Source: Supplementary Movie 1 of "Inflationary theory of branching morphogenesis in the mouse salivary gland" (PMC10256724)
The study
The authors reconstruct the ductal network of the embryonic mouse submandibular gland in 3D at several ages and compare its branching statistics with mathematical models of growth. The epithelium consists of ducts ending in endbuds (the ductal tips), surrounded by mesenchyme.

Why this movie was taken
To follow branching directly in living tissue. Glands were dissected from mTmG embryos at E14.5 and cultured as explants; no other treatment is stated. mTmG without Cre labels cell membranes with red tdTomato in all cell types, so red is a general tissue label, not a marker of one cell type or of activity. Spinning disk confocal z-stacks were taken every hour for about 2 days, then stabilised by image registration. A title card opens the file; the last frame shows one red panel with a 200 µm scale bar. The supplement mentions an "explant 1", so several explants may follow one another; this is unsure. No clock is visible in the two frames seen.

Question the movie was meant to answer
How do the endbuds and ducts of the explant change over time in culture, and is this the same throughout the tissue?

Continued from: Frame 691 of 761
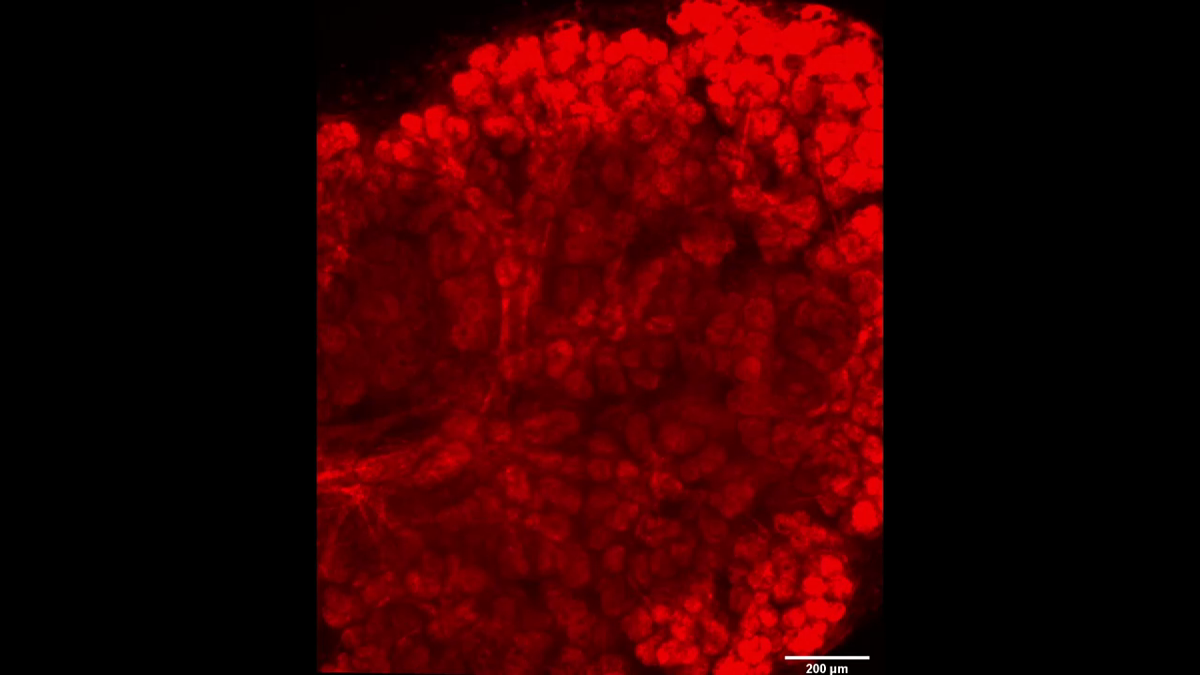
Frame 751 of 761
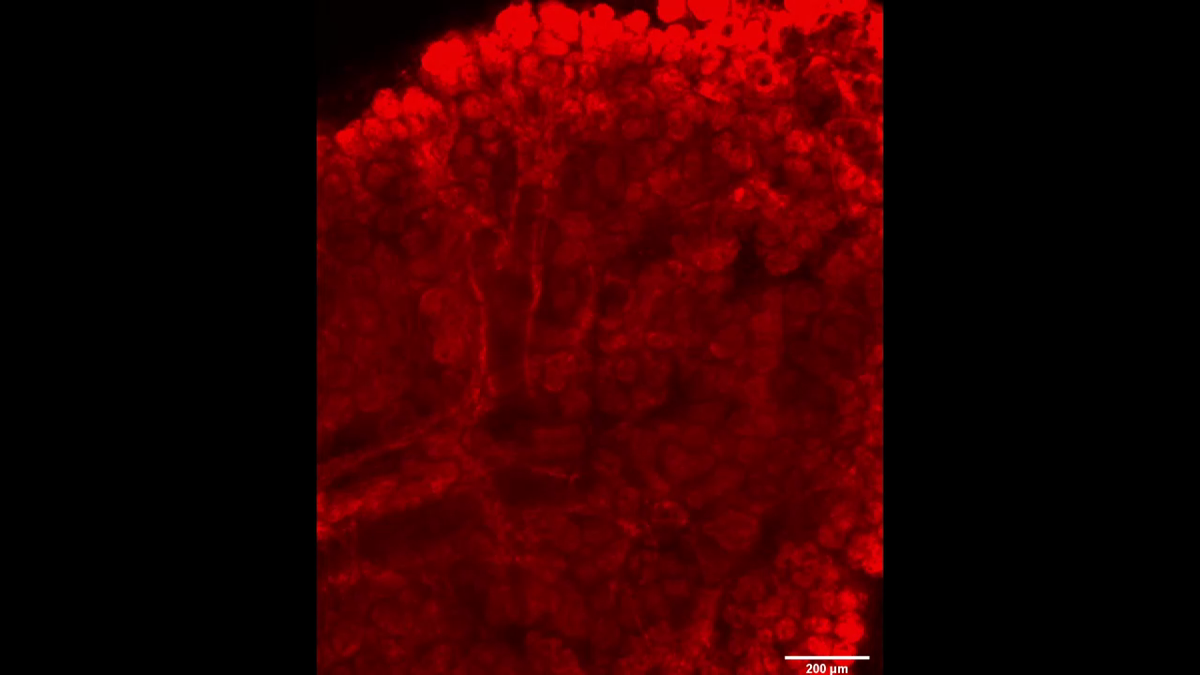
The third gland's ductal framework is opening up as its lobules keep spreading. The two bright edges of the forked cord part gradually, from roughly 45–50 to 105–140 µm in about 13 hours, with a dark space between them, and they continue into the arms around an inner V at the junction. That shape fits one bifurcating duct better than the two neighbouring ducts I also considered. The surrounding tissue spreads by only about 11% meanwhile, so general flattening cannot account for a gap that more than doubles, and stretching along its length should narrow it. Lumen expansion, by fluid transport or by loss of cells from a solid core as described for this gland (PMC1184065), could explain the widening, but so could a focal level moving from the top of a tube toward its middle, or unlabelled matrix inside a sheath, since no apical marker is present.

The upper-left margin advances another 80 µm or so, and the lower lobule partly leaves the field. A ring-shaped profile with a dark centre becomes clear among the upper-right buds, perhaps a lumen, though cell loss could look similar.

Beside the cord, one rounded interior bud stays visible without clefting. This is better evidence of a pause than the dim interior, but the record is too short to prove arrest.

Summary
The embryonic salivary gland grows as an epithelial tree in mesenchyme. From other work, FGF10/FGFR2b signalling promotes proliferation and branching (PMC1184065), clefts split endbuds, and the epithelium behind narrows into duct. Membrane tdTomato marks all cells, so only architecture identifies buds and ducts here.

Three explants follow one another without a clock, each shown in about 37 hourly steps, roughly a day and a half. The first (frames 167–331) was already well branched. By frame 215 its outermost plump bud had broken into several lobes, its lobules fanned out by 287, and by 331 some neighbouring buds had split while others stayed rounded. The second (373–541) spread by roughly 180–225 µm from stalk to upper margin by 437; by 531 plump buds near 70 µm had resolved into lobes near 50 µm, and adjacent fans met. The third (583–751) repeated this spreading and uneven splitting, while a forked, probably ductal structure opened behind its lobules. Interior buds moved apart about as much as marginal ones, so each explant expanded throughout, probably partly by flattening, while visible clefting was concentrated at the margin. There, clefting probably outpaced bud enlargement. Branching had not visibly ended in any gland.

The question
The movie answers this largely, except for final fate. Marginal endbuds keep enlarging and clefting, lobules gain smaller, more numerous buds, and probable ducts emerge behind them, clearest in frames 167–331, 437–531 and 617–691. The change is not uniform: visible splitting is concentrated near the margin in all three glands, and neighbouring marginal buds differ, with two staying unsplit at 287–331 while others split. Inward-facing buds of marginal lobules also branch, and one interior profile in the third gland resolves into two, so the bias is not absolute. In the first gland most followed marginal buds gained lobes, while several interior buds stayed single and rounded, about 50–70 µm across, for roughly 20–30 hours (frames 197–331). This supports reduced branching inside the gland. Permanent arrest is not shown, because the interior dims, probably as it lies deeper, blur could hide shallow clefts, some buds are lost from view, and the records are short.

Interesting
First, the third gland's forked structure widens between its bright edges from about 45–50 to over 105 µm (frames 691–751), while nearby tissue spreads only about 11%. An earlier pair of edges about 25 µm apart (617) blurs in between and may not be the same two walls. This could be lumen expansion by fluid transport or loss of core cells; moderate confidence that it is one bifurcating duct, low for the cause, because a focal shift or matrix within a sheath could explain it. An apical marker with full z-stacks, and blocking ion transport or cell death, would test it.

Second, lobules spread while straight cords appear behind them (331, 617–691). Advancing buds may pull ducts taut, or ducts may elongate and push lobules apart; moderate confidence in the association, low in the cause. Laser-cutting a cord and measuring recoil, with cell tracking, would separate these, and bead tracking in the mesenchyme would measure flattening.

Third, interior buds gain distance from their neighbours yet rarely split, whereas marginal buds get smaller even as fans become crowded (437–531). Crowding alone may therefore not decide which buds cleft; low to moderate confidence, since buds overlap and their spacing in depth is unseen. Tracking bud volumes, cell divisions and FGF signalling in 3D, with FGF10 beads placed beside unsplit interior buds, would test whether local signal supply or crowding sets the pause.

